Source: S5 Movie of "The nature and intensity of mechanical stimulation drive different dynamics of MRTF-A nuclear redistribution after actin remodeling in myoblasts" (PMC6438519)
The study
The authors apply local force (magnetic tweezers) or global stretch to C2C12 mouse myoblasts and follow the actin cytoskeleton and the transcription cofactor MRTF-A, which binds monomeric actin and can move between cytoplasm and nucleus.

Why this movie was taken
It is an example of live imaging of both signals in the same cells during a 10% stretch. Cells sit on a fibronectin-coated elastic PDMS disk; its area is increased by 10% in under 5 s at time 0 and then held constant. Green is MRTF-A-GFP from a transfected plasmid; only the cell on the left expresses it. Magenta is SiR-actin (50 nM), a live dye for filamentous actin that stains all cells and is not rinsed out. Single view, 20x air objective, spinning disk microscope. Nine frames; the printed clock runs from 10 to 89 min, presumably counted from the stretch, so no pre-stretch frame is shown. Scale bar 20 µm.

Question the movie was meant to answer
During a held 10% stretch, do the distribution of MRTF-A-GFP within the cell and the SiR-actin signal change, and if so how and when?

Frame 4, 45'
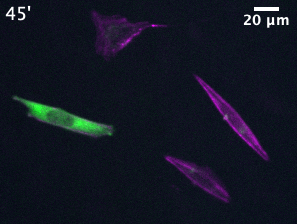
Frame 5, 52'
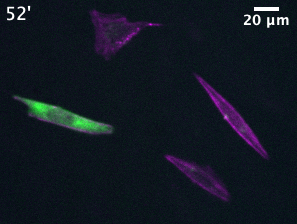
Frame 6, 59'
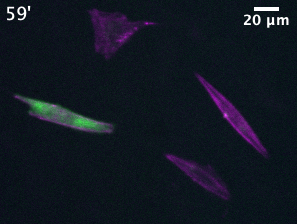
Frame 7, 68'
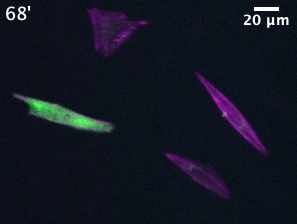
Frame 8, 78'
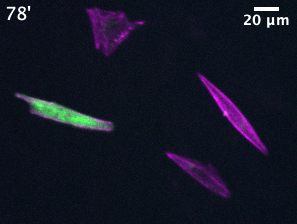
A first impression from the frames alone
Actin signal rises in the expressing cell well before its neighbours in the same dye and on the same sheet. Frames: SiR-actin gains about 60% in the expressing cell from 45 to 68 min while the spindle cells are level or lower; they rise mainly after 68 min, and by 89 min all three have about doubled or more. Reporter bleed-through is unlikely because the reporter falls at 52-59 min as SiR-actin rises. Inference: extra MRTF-A may speed actin assembly through SRF targets, or cells may differ in dye uptake or efflux or respond to stretch at different times. One expressing cell cannot separate these.

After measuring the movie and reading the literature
One cell's actin signal rises before its neighbours'
During a held stretch, the one cell carrying extra MRTF-A brightened in an actin dye about 20 minutes before its three neighbours did so strongly, but with a single such cell this cannot be told apart from ordinary differences between cells.

The cause of this difference cannot be tested here: there is one expressing cell, no unstretched field in this movie, no control for expression, and no other movie with SiR-actin in both kinds of cell (0 of 3 opened).

The difference itself is there. From 45 to 68 min of held stretch the expressing cell gained 59% in SiR-actin, while its three non-expressing neighbours changed by +4%, -10% and +18%. Five mask settings agree. After 68 min the order reverses: the spindles gain 64-78% and the expressing cell almost nothing, losing 16% at the end. One spindle finishes with as large a gain (2.42- against 2.24-fold), so this is a matter of timing.

Even the timing needs narrowing. Up to 45 min the expressing cell and both spindles gained alike, about a third. Its lead over the nearer spindle is only 3 min at 1.15 or 1.25 times the starting level, and about 20 min from 1.35 times upward. What differs is that the expressing cell kept rising while the spindles paused.

Simple artefacts do not explain it. Background and noise are constant. At 45 min the nucleus is dark in green and nearly as bright as cytoplasm in magenta, so reporter light is not leaking through. Green falls in every cell at 59 min, probably defocus, but fine magenta contrast in the expressing cell is steady. Cell shape may contribute: the first gain lies mainly over the nuclear region and the right end narrows.

MRTF-A enters that cell's nucleus over the same period, as the authors' account predicts. But the match is not specific. The same MRTF-A curve correlates with SiR-actin in the non-expressing triangular cell nearly as well (r 0.96 against 0.97), so it says little about cause.

Neighbours without the reporter are staggered too: the two spindles pass 1.25 times their start 31 min apart. Against that scatter the expressing cell gives p of about 0.1, in a window picked after looking. The paper's median curve begins its late rise at about 45-60 min, so the expressing cell is on schedule. Uneven dye efflux, known for SiR-actin, remains possible.

The paper (PMC6438519) reports the rise and its link with MRTF-A, but outlined cells by GFP and apparently left neighbours unmeasured. What is left as new is one early cell. I take it as one example of cell-to-cell variation in a known response; whether MRTF-A expression matters cannot be told.

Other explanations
1. Extra MRTF-A speeds assembly through SRF targets, about 7%. Missing tests: SRF-binding mutant, more cells. For: MRTF-SRF activation is maximal 30 min after serum. Against: magenta is up 21% at 52 min with the green ratio only 0.54, though frames 7-12 min apart cannot settle order; the authors expect little new actin within 2 h; E does not lead both spindles before 45 min and ends no higher than S1.

2. Expression or transfection changes timing without transcription, about 7%. Untested here. The paper's F-/G-actin ratios are normalised to MRTF-A-GFP cells, with no untransfected comparison (Fig 1E).

3. Dye uptake or efflux differs between cells, about 13%. For: dye present unrinsed; SiR-actin is efflux-limited in U-2 OS and labels cells unevenly; the late rise also occurs, smaller, in unstretched controls (Fig 4B). Against: 15 h of loading; E's edge bundles brighten, which free dye would not give. Verapamil or phalloidin would test it.

4. Cell shape or focal plane, about 12%, perhaps contributory. For: E's right end narrows; from 45 to 59 min magenta over the nuclear zone doubles (35.6 to 70.8) while the right tip gains little (38.6 to 45.0). A z-stack would test it. Against: area falls about 1% from 45 to 68 min; fine magenta contrast is steady; neighbours in the same frames do not share the rise.

5. GFP bleed-through, about 1%. Against: nuclear test above, and from 45 to 68 min green changes 1.08-fold while magenta changes 1.59-fold.

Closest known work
Nearest: PMC6438519 (opened). Same movie; population-level late SiR-actin rise with nuclear MRTF-A under 10% stretch. What is left as new is only that 1 expressing cell rose earlier than 3 non-expressing neighbours.
PMC12684325 (opened, passages): SiR-actin is efflux-limited in U-2 OS and labels cells unevenly; no stretch or MRTF-A.
PMC9101353 (opened, passages): peripheral stress fibres gain actin with a time constant of about 427 s after stretch; faster, no MRTF-A.
PMC4346610 (opened, passages): cyclic stretch on soft pillars, stress fibres and nuclear MRTF-A by 2 h; cyclic, not static.
PMC4018493 (opened, passages): MRTF-SRF gene activation at 30 min of serum; bears on rival 1 only.
PMC10539384 (not opened, abstract only): MRTF-A gain of function in mice; no single-cell actin time course in the abstract.

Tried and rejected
- Display rescaling: no sign, constant background and noise.
- Segmentation dependence: five settings agree.
- Bleed-through: rejected by the nuclear test.
- Larger total gain in E: rejected.
- E leading all neighbours throughout: rejected, level with both spindles to 45 min and only 3 min ahead of S1 at low thresholds.
- Own-cell coupling as evidence of cause: rejected by a negative control, since E's MRTF-A ratio tracks SiR-actin in the non-expressing T nearly as well.
- Lag of MRTF-A behind actin: not resolvable at this frame spacing.
- Matching movie: none.
- Literature searches on titles and abstracts found no such comparison.

